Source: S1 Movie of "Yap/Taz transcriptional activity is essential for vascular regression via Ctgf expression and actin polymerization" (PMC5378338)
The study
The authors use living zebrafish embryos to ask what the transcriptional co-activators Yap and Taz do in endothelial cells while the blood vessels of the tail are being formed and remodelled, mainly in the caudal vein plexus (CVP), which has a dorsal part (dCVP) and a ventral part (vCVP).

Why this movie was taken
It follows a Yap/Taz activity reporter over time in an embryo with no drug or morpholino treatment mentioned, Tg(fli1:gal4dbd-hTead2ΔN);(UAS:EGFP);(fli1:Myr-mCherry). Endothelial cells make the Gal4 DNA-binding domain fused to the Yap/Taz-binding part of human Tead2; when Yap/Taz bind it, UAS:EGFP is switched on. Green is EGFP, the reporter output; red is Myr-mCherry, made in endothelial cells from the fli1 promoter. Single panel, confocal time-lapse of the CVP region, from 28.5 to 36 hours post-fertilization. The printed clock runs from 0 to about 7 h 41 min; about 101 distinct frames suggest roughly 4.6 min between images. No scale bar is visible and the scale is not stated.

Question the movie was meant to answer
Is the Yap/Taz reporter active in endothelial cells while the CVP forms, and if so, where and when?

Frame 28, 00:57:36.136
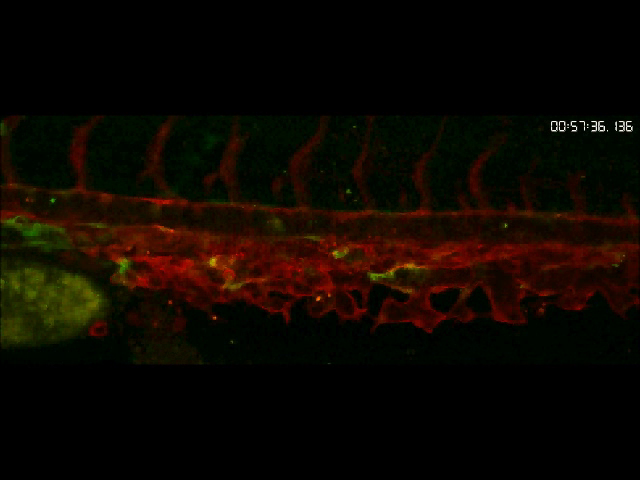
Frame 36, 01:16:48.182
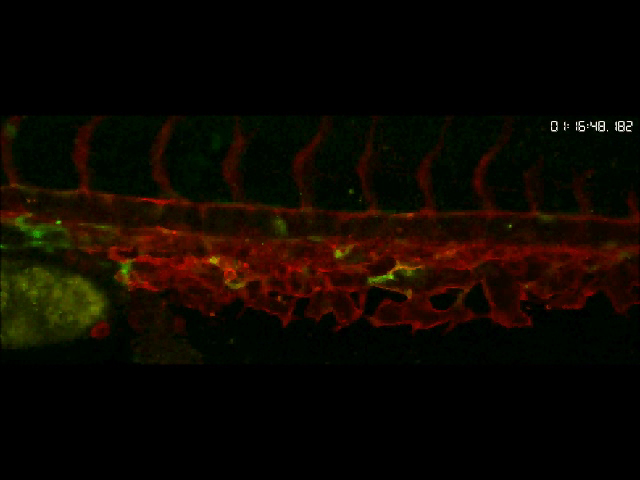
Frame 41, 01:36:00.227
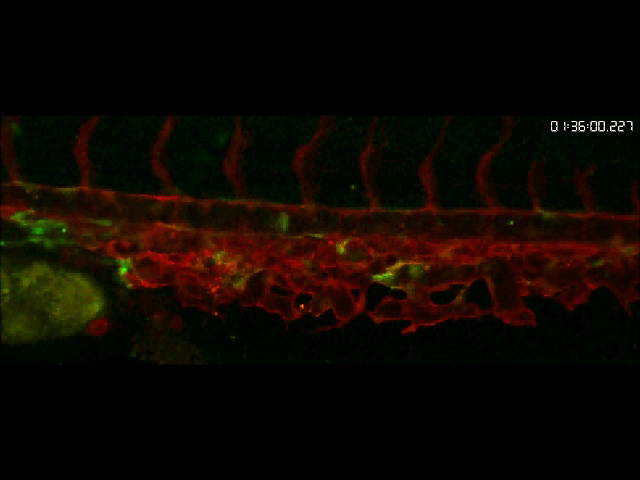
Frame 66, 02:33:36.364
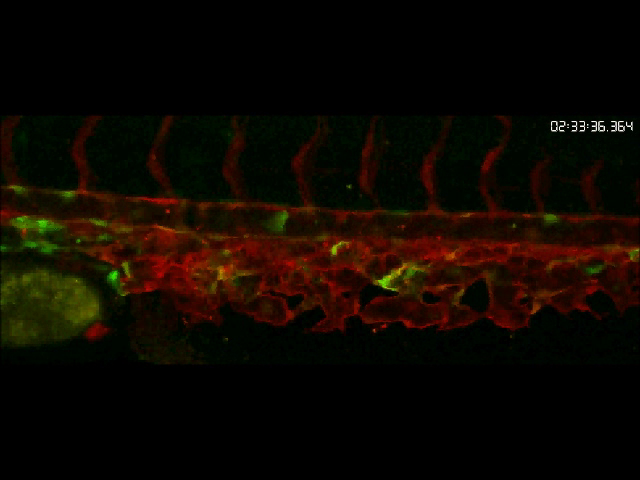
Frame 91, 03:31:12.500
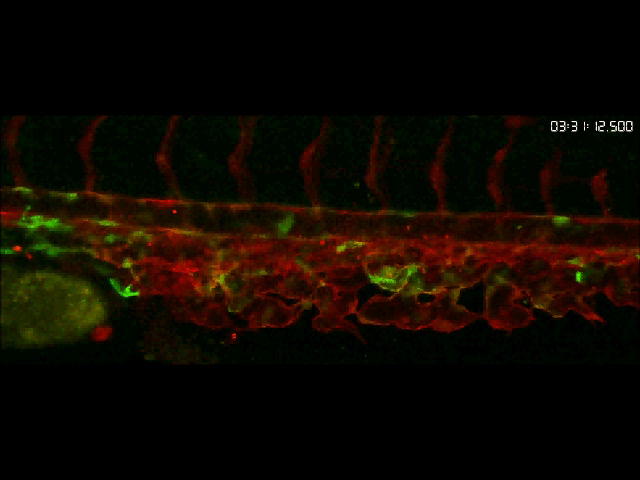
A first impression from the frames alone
New ventral reporter output appears first in cells that bridge or border avascular gaps. Frames: faint EGFP appears on the strand dividing the two tail-ward gaps at about 1.0-1.3 h, soon after the triangular gap closes, then becomes a bent band and a foot along that gap by 4.5 h. The brightest body also borders two persistent gaps. Knowledge: Yap/Taz respond to tension and cell spreading. Inference: cells stretched as bridges between loops may reach the Yap/Taz threshold before cells at free sprout edges. A thin strand seen edge-on also concentrates cytoplasm, so geometry could contribute.

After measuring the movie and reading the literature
Reporter glow near vessel gaps: no clear preference
In one zebrafish tail, one thin vessel strand between two gaps switches on the Yap/Taz reporter early, but 4 of the 5 gaps that formed and could be followed already had some glow at their rim before they closed, and new glowing spots did not touch enclosed gaps significantly more often than chance.

The first reader proposed that ventral Yap/Taz reporter output appears first in cells that bridge or border avascular gaps, because they are stretched. The decisive tests (EGFP per cell in 3D, tension, nuclear Yap/Taz) cannot be run on one flattened movie of one embryo, and those that can do not support the rule.

The local event is real. The file has 25 distinct images, 19.2 min apart. One cord between a round and a triangular gap turns green early: its green rises from 11 to 69 in 3.8 h while similarly red tissue goes from 9 to 17, and red in the cord is nearly flat. Colour bleed and edge-on thickness alone do not explain it.

The order does not fit. The cord exists at time zero and is about 2.4 times its reference at 0.64 h, whereas the triangle closes stably only at 1.0-1.3 h. Of 5 gaps first enclosed during the movie and followed for at least four images, 4 had a partly green rim beforehand, and the fifth stayed almost dark for 2.9 h. EGFP lags its trigger (established knowledge). Stretch older than the movie remains possible.

It is not shown to be general. New persistent spots touch enclosed gaps in 1-7 of 15-31 cases against 1.3-5.4 expected (p 0.25-0.93; lowest p 0.06 with open bays), with only 30-67% power for a 2.5-fold effect. In favour of the claim, gap rims are greener than free edges at equal red. However, interior tissue is too, and most of the excess over depth-matched tissue comes from one bright body, except at 4.5 h. One cell at the open edge turns on at 1.9-2.2 h.

A plainer reading is mosaic onset followed by growth in and around positive patches: 96% of newly green ventral pixels join earlier patches, though brightening, drift and movement all count as joining. Spread from the dorsal plexus is clear in 1 of 2 arms, and 52 isolated onsets show no depth trend. Cell movement is therefore only inferred.

The source paper reports dorsal-first, then ventral signal with counts in 12 embryos, and dependence on circulation. Its Fig 2E appears to show this embryo, with the green-rimmed triangle visible at 32 hpf. Ventral sprouting looks normal when Yap/Taz is blocked. What remains unsaid there is one strand's time course and mostly negative gap counts.

Verdict: one true strand; generalisation and cause unsupported.

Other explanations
(1) Bridge stretch or tension triggers Yap/Taz. No tension or nuclear Yap/Taz test can be run here. For: strand early (1 of 1); rims greener than free edges at equal red. Against: green before enclosure in 4 of 5 gaps, almost none after it in 1 of 5; reporter delay puts the trigger earlier still (established knowledge); a free-edge cell turns on early; no significant enrichment. Since the strand already existed at t=0, older stretch is not excluded. About 0.08.
(2) Edge-on geometry. For: cytoplasmic EGFP could look concentrated in thin cords; could add to rim contrast. Against as sole cause: about sixfold green rise with red nearly flat. About 0.07.
(3) Flow or pressure in newly perfused segments. For: cardiac arrest lowers and norepinephrine raises positive-cell number (Fig 3C-E). Perfusion cannot be seen at 19-min sampling. May drive the mosaic, so not exclusive. About 0.12 as the specific cause of the strand's timing.
(4) Positive cells arriving from the dorsal plexus. For: right arm (1 of 2). Against: no depth trend in 52 onsets. About 0.08 as the main cause.
(5) Compression or colour bleed. Rejected for the strand; single-pixel green outlines elsewhere are compression.

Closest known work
Nearest: PMC5378338 (source, opened). Same reporter and apparently the same embryo (Fig 2E), with the dorsal-first rise and flow dependence. What it leaves unsaid is the one strand's time course and the gap counts here, which are mostly negative.
PMC4895351 (opened at passages): same reporter, flow-dependent in the opercular artery; no gaps.
PMC6033906 (opened at passages): CTGF-based reporter in endothelium, lowered in silent-heart morphants; no gap analysis in those passages.
PMC10706262 (opened at passages): time-lapse of CVP pillars and meshes, meshes mainly by sprouting; same structures, no Yap reporter in those passages.
PMC5814147 (opened at passages): mouse retina, nuclear YAP/TAZ in a subset of tip and stalk cells at the sprouting front; YAP needed for stretch-induced proliferation in culture. Supports a stretch link in general, not bridges before edges.
PMC13374368 (preprint, opened at passages): cyclic stretch to Yap via Piezo1 in haemogenic endothelium; different vessel and readout.
PMC8564058, PMC8318303: seen in search only.

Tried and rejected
Gain drift and colour bleed: rejected for the strand. First onset test (8 of 67 events against 5.9 expected, p 0.23 at threshold 30) included specks, so it was redone with persistence and depth matching. Dorsal-to-ventral arrival as the general explanation: narrowed after a check (52 onsets, rho 0.07, p 0.62) and because only 1 of 2 arms is clear. Triangle-arm tracking jumped 19-22 px at 5.4-5.8 h, so later arm values were not used. Closure at 0.96 h is borderline between gap masks and the floor measure, hence 1.0-1.3 h; the tracked gap in a check counts it from 1.28 h and does not include the transient enclosure at 0.32 h. Tracked gaps are not independent: the strand borders two of them.

